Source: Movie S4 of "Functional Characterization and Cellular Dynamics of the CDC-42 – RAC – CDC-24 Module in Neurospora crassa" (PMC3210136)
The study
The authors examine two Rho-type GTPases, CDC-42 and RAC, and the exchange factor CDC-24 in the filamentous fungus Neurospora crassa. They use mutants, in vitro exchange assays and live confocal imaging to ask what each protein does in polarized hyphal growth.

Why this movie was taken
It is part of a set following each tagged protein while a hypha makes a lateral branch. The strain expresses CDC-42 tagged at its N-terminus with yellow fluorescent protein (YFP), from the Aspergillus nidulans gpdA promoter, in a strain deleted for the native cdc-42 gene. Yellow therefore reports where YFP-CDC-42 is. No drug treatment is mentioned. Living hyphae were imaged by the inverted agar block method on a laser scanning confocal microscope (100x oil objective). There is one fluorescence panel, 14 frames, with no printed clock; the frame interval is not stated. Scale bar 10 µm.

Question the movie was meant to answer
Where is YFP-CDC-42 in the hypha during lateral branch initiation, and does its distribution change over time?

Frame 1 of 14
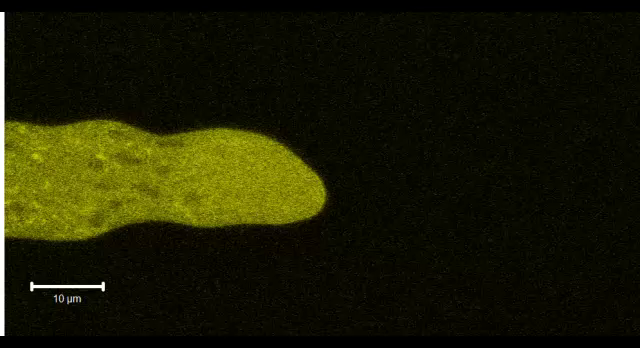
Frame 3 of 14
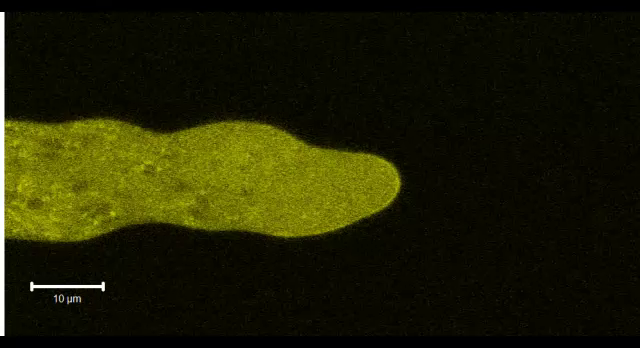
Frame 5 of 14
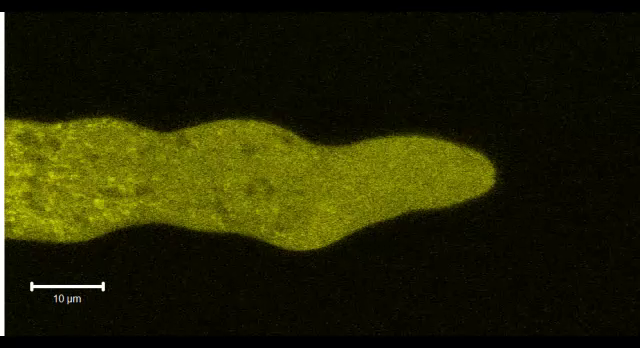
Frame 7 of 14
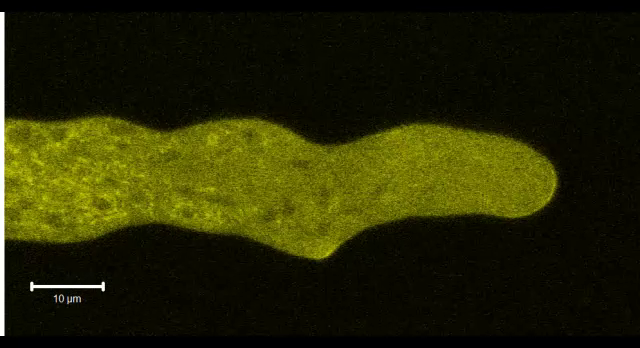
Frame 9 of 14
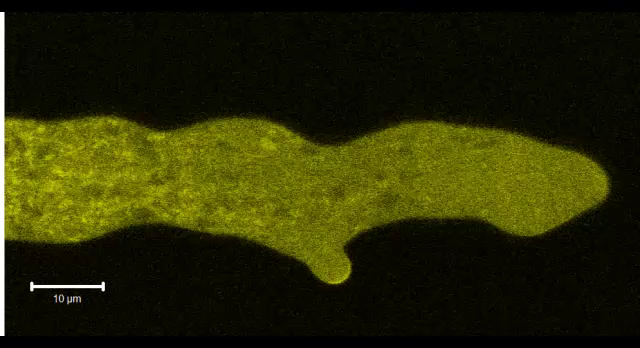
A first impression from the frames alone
The branch grows from wall that was at or beside the main apex in frames 1–2, and the site keeps pushing outward with no visible pause. In frame 1 the apex is lopsided and leans toward the flank that later branches. The branch later emerges at nearly the same distance along the hypha as that first apex. After the main tip turns to the other side, this flank moves outward in every following frame, by roughly 0.5–1.6 µm per step as read from the contact sheets. It sharpens by frame 7 and is clearly protruding by frame 8. This movie may therefore show part of an old apical growth zone left behind by a steering tip and later taken over as a branch, instead of a new site starting in quiet lateral wall. If so, asking whether CDC-42 arrives before swelling may not suit this event, because the patch could be inherited from the apex. Inheritance is inference: the site could have been newly selected in wall that was still soft, and no continuous CDC-42 patch is visible.

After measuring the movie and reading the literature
Branch site kept bulging after tip turned away
In one fungal filament, the shoulder left behind by a turning tip kept bulging until it became a side branch while nearby wall positions slowed almost to a stop, but other branches in the same study grew from nearly still wall, so this is one route and not a rule.

The tests that inheritance needs (wall marking, a Spitzenkörper marker, finer sampling, many turning hyphae) cannot be run here, and the one that can be, continuity of CDC-42 at the site, came out against it. What remains is one hypha, one of five branch events in the set, with two of five showing the opposite.

What is seen is sound. In frame 1 the apex leans about 2.5 µm toward the future branch side and by frame 4 has steered away. The bud tracks back to the lower shoulder of that first dome, 3.8 µm from its foremost point. Figure 10A shows the same hypha with times, giving about 31 s per frame. The site moves 1.74, 0.73, 0.84, 1.02, 0.65 and 0.89 µm per frame, then about 1.6 as the bud forms. Five of five other wall positions in this hypha decay toward zero. Threshold and blur do not change this, though two control end values rise to about 0.3 at the highest threshold.

The cause is less certain. Through frame 4 the site moves no faster than ordinary shoulders; only later does it stand apart. CDC-42 is not enriched there in frames 1 and 2, appears in frame 4, falls in frame 5, and returns in frames 7 and 9. The summit of the bulge also drifts about 5 µm forward, and wall just behind it slows, so a fixed inherited patch fits poorly. I favour a new site chosen in wall still widening, with residual widening running into branch growth. Inheritance remains at about one in five.

Elsewhere, sustained expansion is neither needed nor enough. In S5 the RAC site moves 0.09-0.40 µm per frame before its bud. In S3 a shoulder holds still within about a pixel in frames 3-6, then sprouts, possibly from out of focus. In S6 one branch is compatible by eye, one is spoiled by defocus, and a bump that expanded for three steps aborted. All four S1 wall positions decay without branching.

The paper reports CDC-42 at least a minute before emergence; the passages read do not mention the continuing bulge, which its figure shows. Branch sites derived from growing tips are already in print, for Streptomyces and, as cited there, for SPA-2 in Neurospora. What is new is one measured case, and a caution that emergence here has no sharp start.

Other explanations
1. Polarity domain physically inherited from the apex (first reader's reading). For: bud tracks back to the dome shoulder; movement never falls near zero. Against: CDC-42 not continuous; traced origin 3.8 µm off the foremost point; lobe summit drifts; 2 of 4 other branches start from nearly still wall. About 0.2.
2. Asymmetric apical branching, the flank being a weak second apex. For: early bulge, two growth directions. Against: bud forms about 3 min later, roughly 34 µm behind the tip. No Spitzenkörper marker, so untested. About 0.15.
3. Ordinary shoulder widening throughout, with an unrelated later branch. For: every shoulder widens at first. Against: 5 of 5 same-hypha controls decay, the site does not. About 0.1.
4. Focus, drift or threshold artefact. Against: checks. About 0.05.
Caveats for all: the site was picked after the fact because it branched, and all hyphal wall was once at an apex, so overlap with an earlier apex position carries no weight alone.

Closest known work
Nearest opened: PMC3297577. In Streptomyces, DivIVA tip foci split, stay behind and later make branches (42 of 52 traced); it cites Neurospora work in which SPA-2-GFP foci detach from the apical assembly and give lateral branches. I did not open that cited paper. Same: a branch site derived from a growing tip. Differs: follows a polarity focus, not wall expansion. Left as new: one measured case of branch-site wall movement that does not decay, with CDC-42 only intermittent.
PMC3210136 (source, opened): CDC-42 before emergence.
PMC6613077 (opened): Neurospora lateral and apical branching; daughter forms its own Spitzenkörper.
PMC3265482 (opened): no BUD-6 at incipient branch points.
PMC12387980 (opened): endocytic patches at the emerging protuberance.
PMC9882835 (abstract only): wall dynamics in Aspergillus tip growth.

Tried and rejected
Rim-enrichment maximum anywhere on the flank: dominated by bright structures near the rear wall; replaced by site-restricted profiles. Upper-wall tracks in a check jumped to the lower contour; redone with a clipped border. Trade-off of CDC-42 between tip and site: edge sharpness varies too, nine frames, not claimed. S5 after frame 3 not tracked because the panel shifts. First S6 lower-branch step (4.55 µm) discarded because tracking ran to the tip. A general claim that branches on turning hyphae start in wall that never stopped: rejected on S3 and S5. Bulging before CDC-42 as a special feature: dropped, because through frame 4 the steps match control shoulders.

